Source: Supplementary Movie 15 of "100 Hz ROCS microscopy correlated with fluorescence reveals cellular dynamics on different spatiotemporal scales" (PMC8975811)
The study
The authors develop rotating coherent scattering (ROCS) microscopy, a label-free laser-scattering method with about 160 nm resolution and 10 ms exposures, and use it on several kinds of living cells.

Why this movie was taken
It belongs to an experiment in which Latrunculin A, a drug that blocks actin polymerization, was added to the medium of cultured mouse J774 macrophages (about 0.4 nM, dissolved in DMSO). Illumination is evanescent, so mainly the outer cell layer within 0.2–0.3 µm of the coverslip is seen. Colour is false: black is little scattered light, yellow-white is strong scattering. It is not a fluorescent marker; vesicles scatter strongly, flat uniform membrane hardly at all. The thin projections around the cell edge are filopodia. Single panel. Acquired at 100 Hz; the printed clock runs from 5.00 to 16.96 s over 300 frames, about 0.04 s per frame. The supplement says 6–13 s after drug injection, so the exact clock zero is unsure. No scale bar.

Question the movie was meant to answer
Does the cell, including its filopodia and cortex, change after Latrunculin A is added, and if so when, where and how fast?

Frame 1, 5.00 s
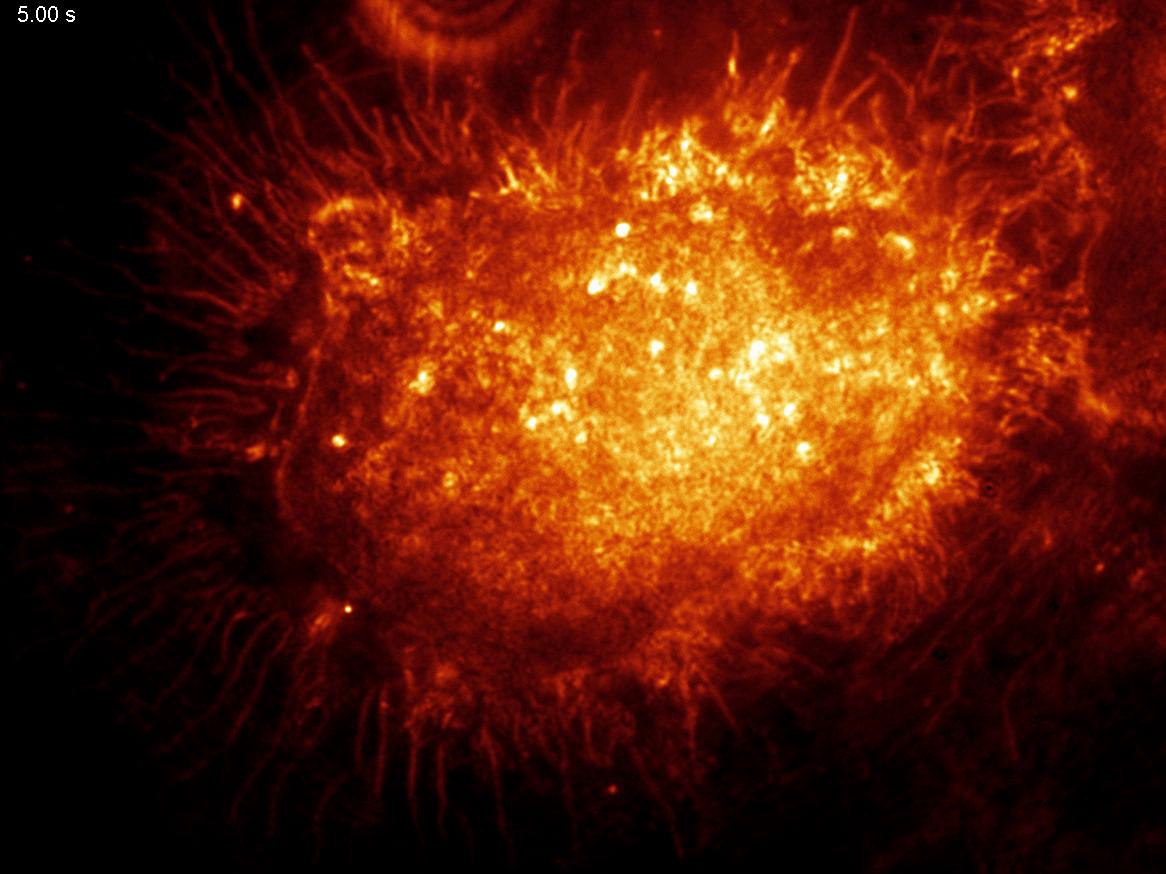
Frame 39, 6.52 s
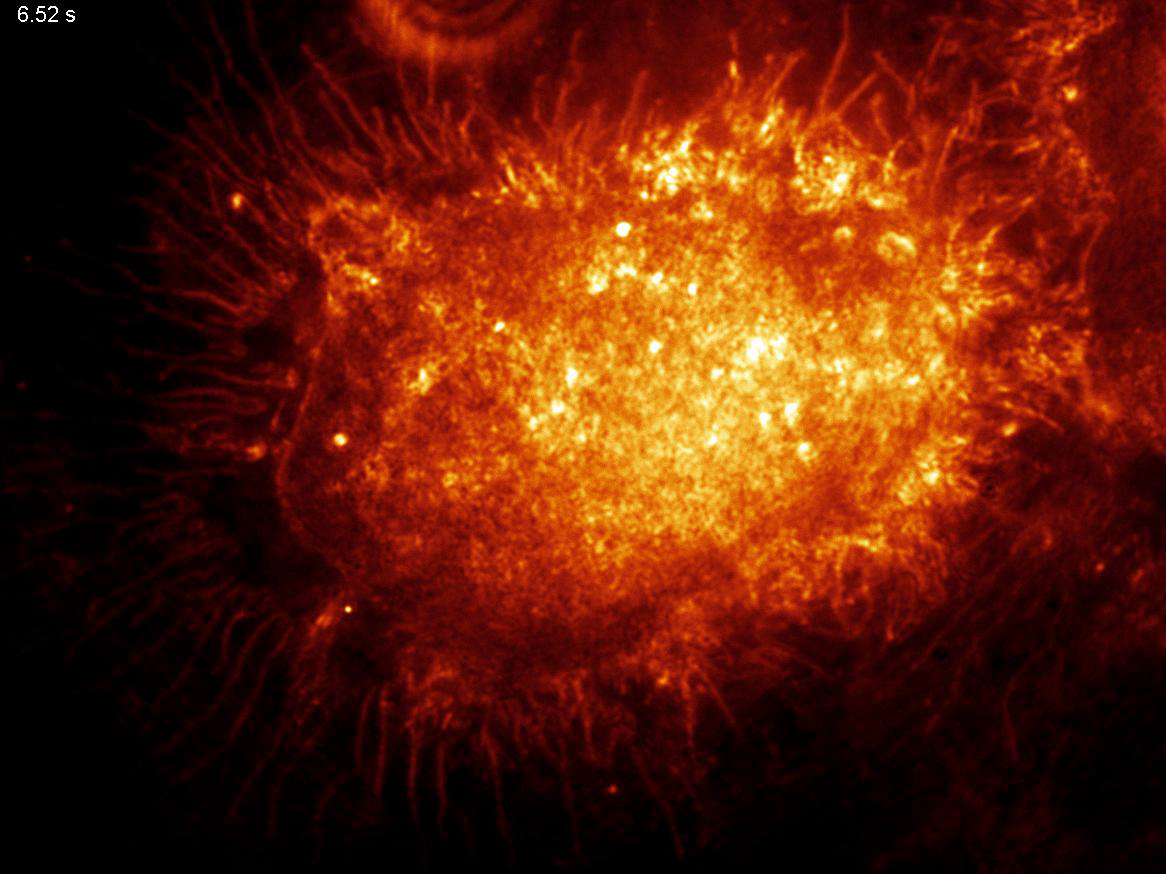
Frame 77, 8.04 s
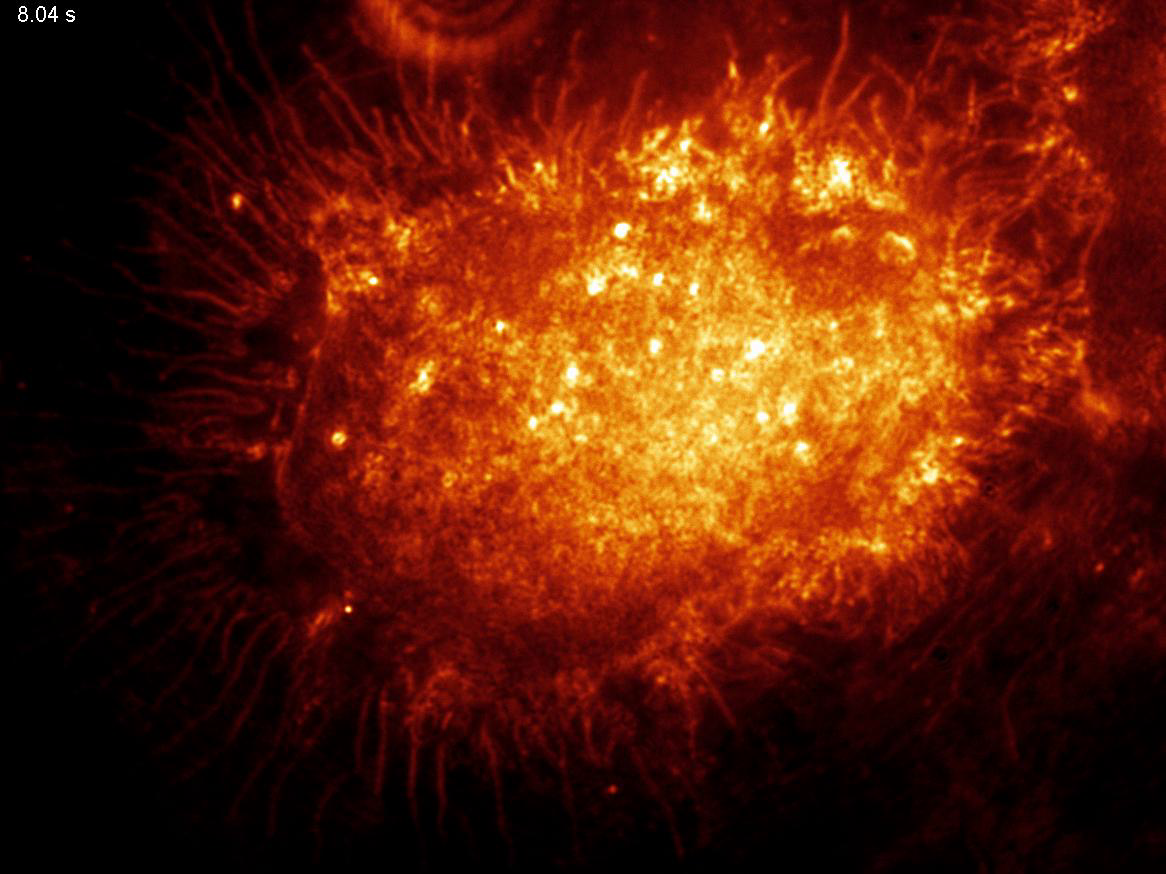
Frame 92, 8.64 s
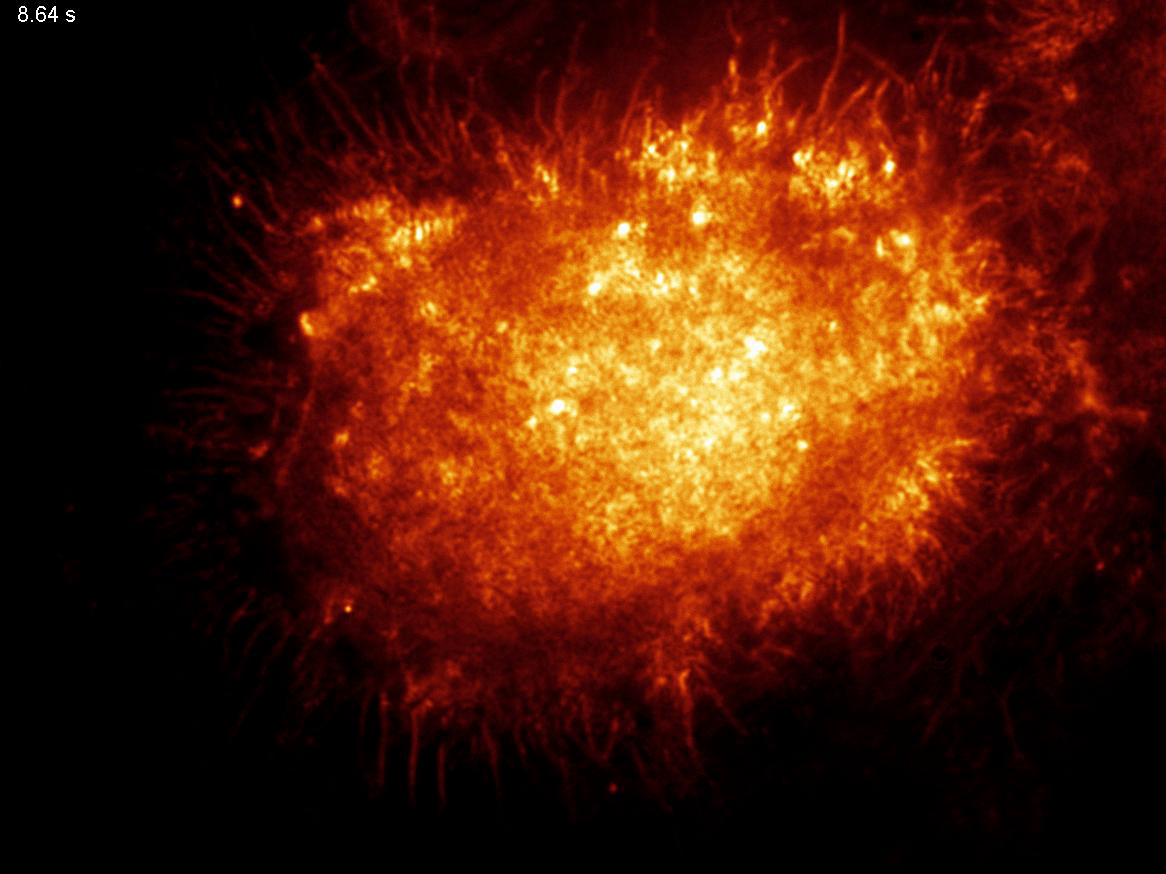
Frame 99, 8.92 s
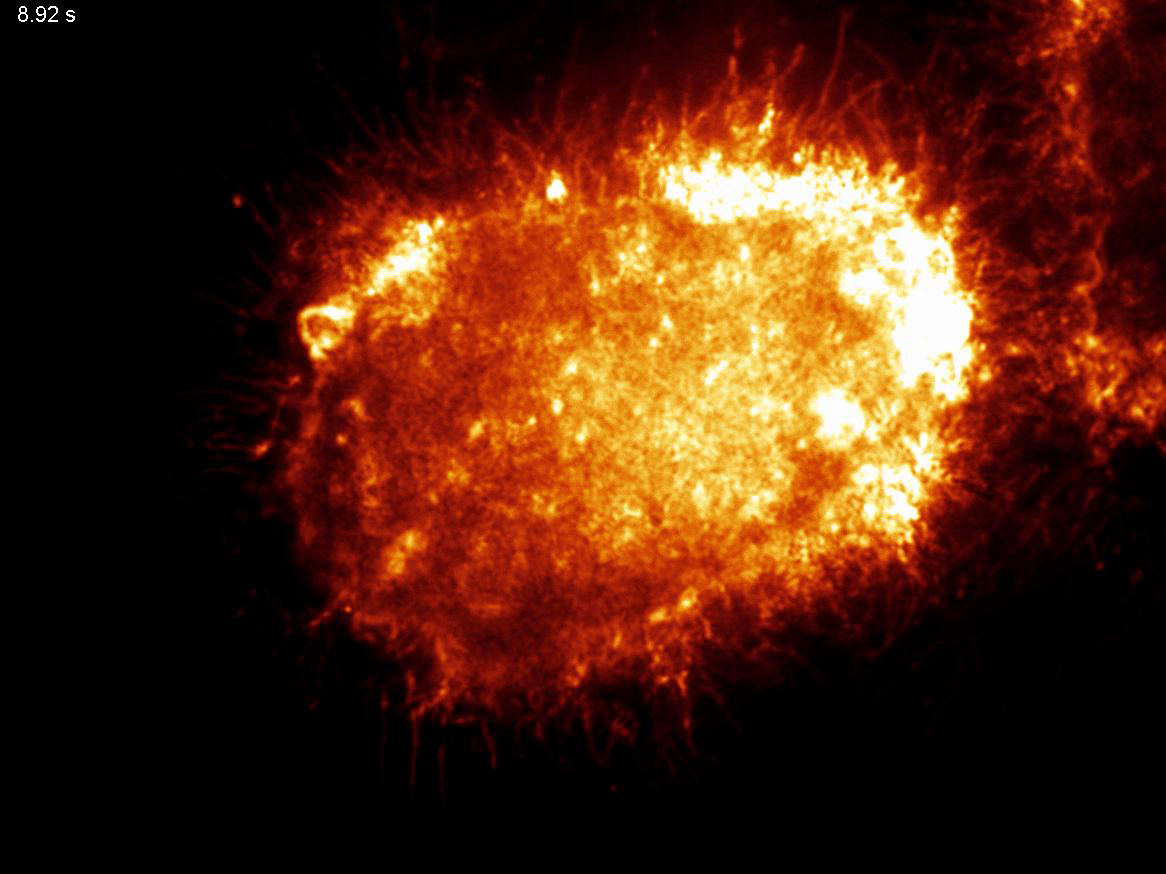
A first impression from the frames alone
A constellation of vesicles disappears and returns with its geometry preserved. Seen: three neighbouring bright bodies and a ring-like body near the free edge are clear before the event and lost or almost lost during it. By eye, bright bodies stand at nearly the same places and in the same mutual arrangement in the last second. Established: endosomes and lysosomes in a loosened cytoplasm should drift, especially if the cell is squeezed. Inference: the cytoplasm holding them was lifted or optically masked and then restored almost elastically, rather than fluidised. This argues against bulk loss of the confining network in this region. It goes beyond a count of matches because the relative layout is kept.

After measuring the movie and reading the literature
Spots vanish and return in place
In one macrophage, 15 of the 20 brightest internal spots vanished from view during an abrupt event after drug injection and reappeared within eight seconds almost where they had been, but fixed specks and an out-of-focus ring outside the cell body dimmed and partly returned too, so some of the vanishing is probably optical.

Two tests come first because they limit everything else. The return did not repeat in the one other Latrunculin cell that could be followed (0 of 1), and no height, label or raw-intensity measurement exists to say why the bodies vanished.

In this cell the observation is real. Of the 20 brightest interior bodies before the event, none was matched at frames 104-135, 8 by frames 186-200 and 15 by frames 286-300; random or shifted positions gave at most 3 in that last window. The central trio kept its shape to within about 3 px, and its distance to the body near the free edge was 193.8 px at start and end. Five of 20 bodies, and most of the fine texture, did not return.

Did the bodies travel? They fade in place and re-emerge in place. Averaged over 13 returning bodies, the layout was barely detectable at frames 104-110, best at 98% of its size, lost at frames 111-135, and back at its original size from frames 136-150. A brief excursion inside that one-second gap is possible. The final displacement of 2.8 px exceeds the 1-1.6 px seen over shorter times before, and is about what continued slow wandering would give (inference). Freely diffusing vesicles should have moved by micrometres (rough estimate from established physics), so these bodies stayed confined. Whether the drug ever loosened their surroundings is untested, so the return does not by itself show that a network resisted it. In the DMSO-only cell 7-8 of 20 spots also hold position at 9-14 s lag.

Elastic restoration is the weaker step. Objects outside the cell body behaved likewise: a defocused ring lost 97% of its contrast and regained a little, three stationary specks fell to 5-46% of peak and partly recovered, and filopodia reappeared along old tracks. Some of the disappearance is probably optical. Yet body contrast fell far more than interior brightness, a bright rim formed, and the single DMSO-only control showed no event, so a real lift may contribute. Clipping and a possibly nonlinear display limit intensity comparisons.

The paper reports signal loss and recovery and shows spots before and after in Fig. S7; the passages read do not discuss their positions or the dimming of fixed objects. Movies 12 and 14 end before recovery. That cytoplasm behaves as a fluid-filled sponge is known (PMC13008352). What is left as new is one measured return in one cell, and a caution: returning positions together with dimmed fixed specks question how much of the apparent retraction is motion.

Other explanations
1. Optical or medium transient only (DMSO plume, index change, loss of total internal reflection, stray light), cell almost unmoved; about 0.35. For: ring and specks outside the cell body change in the same event; layout returns at scale 1.00. Against: the single DMSO-only control shows none (ring mean 48-50), although uneven mixing is not excluded; the one speck that stays bright keeps its width (about 5.8 px), against gross defocus; dimming is not uniform. 
2. Basal face lifted slightly and resettled with layout kept; about 0.35, can act together with 1. For: bodies lose more contrast than haze; sharp rim. Against: does not by itself explain separate specks and ring; no height data. 
3. Lateral contraction then elastic recoil; about 0.12. For: scale 0.98 at frames 104-110, 1-px mean shift at 96-100. Against: first detectable return, frames 136-150, is already at scale 1.00. Blind at 111-135. 
4. Bodies fixed to the coverslip or a stuck image pattern; about 0.15. For: speck-like immobility. Against: bodies jitter individually, change shape, 5 of 20 do not return, and they vanish while a fixed speck persists. A basal membrane tether would look similar. 
5. Chance or different vesicles; chance under 0.03 (15/20 against max 3/20). Replacement at marked sites cannot be excluded without labels.

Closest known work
Nearest opened: PMC8975811, the source (same cell; whole-cell signal loss and recovery reported, vesicle layout not). 
PMC13008352 (opened at passages): cytoplasm as a fluid-filled sponge, seconds-long surface-height changes after local force, amplitude unaffected by latrunculin. Same: a seconds-scale response of a solid phase with fluid. Differs: AFM and pressure, no vesicle constellation that vanishes and returns. 
PMC6125338 (opened, but the passage search had no match; abstract read): vesicle fluctuations in fibroblasts depend on myosin II. Differs: no event. 
PMC8649806 (abstract only): poroelastic volume change after osmotic shock. 
PMC11094012 (abstract only): review of organelle anchoring. 
PMC4964612 (abstract only): earlier ROCS method. 
Left as new: the measured return of a spot layout in one cell, with simultaneous dimming of fixed objects.

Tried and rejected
Chance matching: rejected by random and shifted nulls. Looser matching of all peaks: 21 of 44 against null 1.7. Frozen or spliced frames: none. Camera drift: isolated speck stable within about 0.5 px. Gross defocus: width of the persistent speck unchanged; the two dimmer specks measured narrower while dim, so they are not informative. Common contraction during the blind interval: searched by scale and shift, nothing above null at frames 111-135. Repeat in Movie 16: failed. Checks gave no output and were rerun; the lost end of a check was rerun in a check.

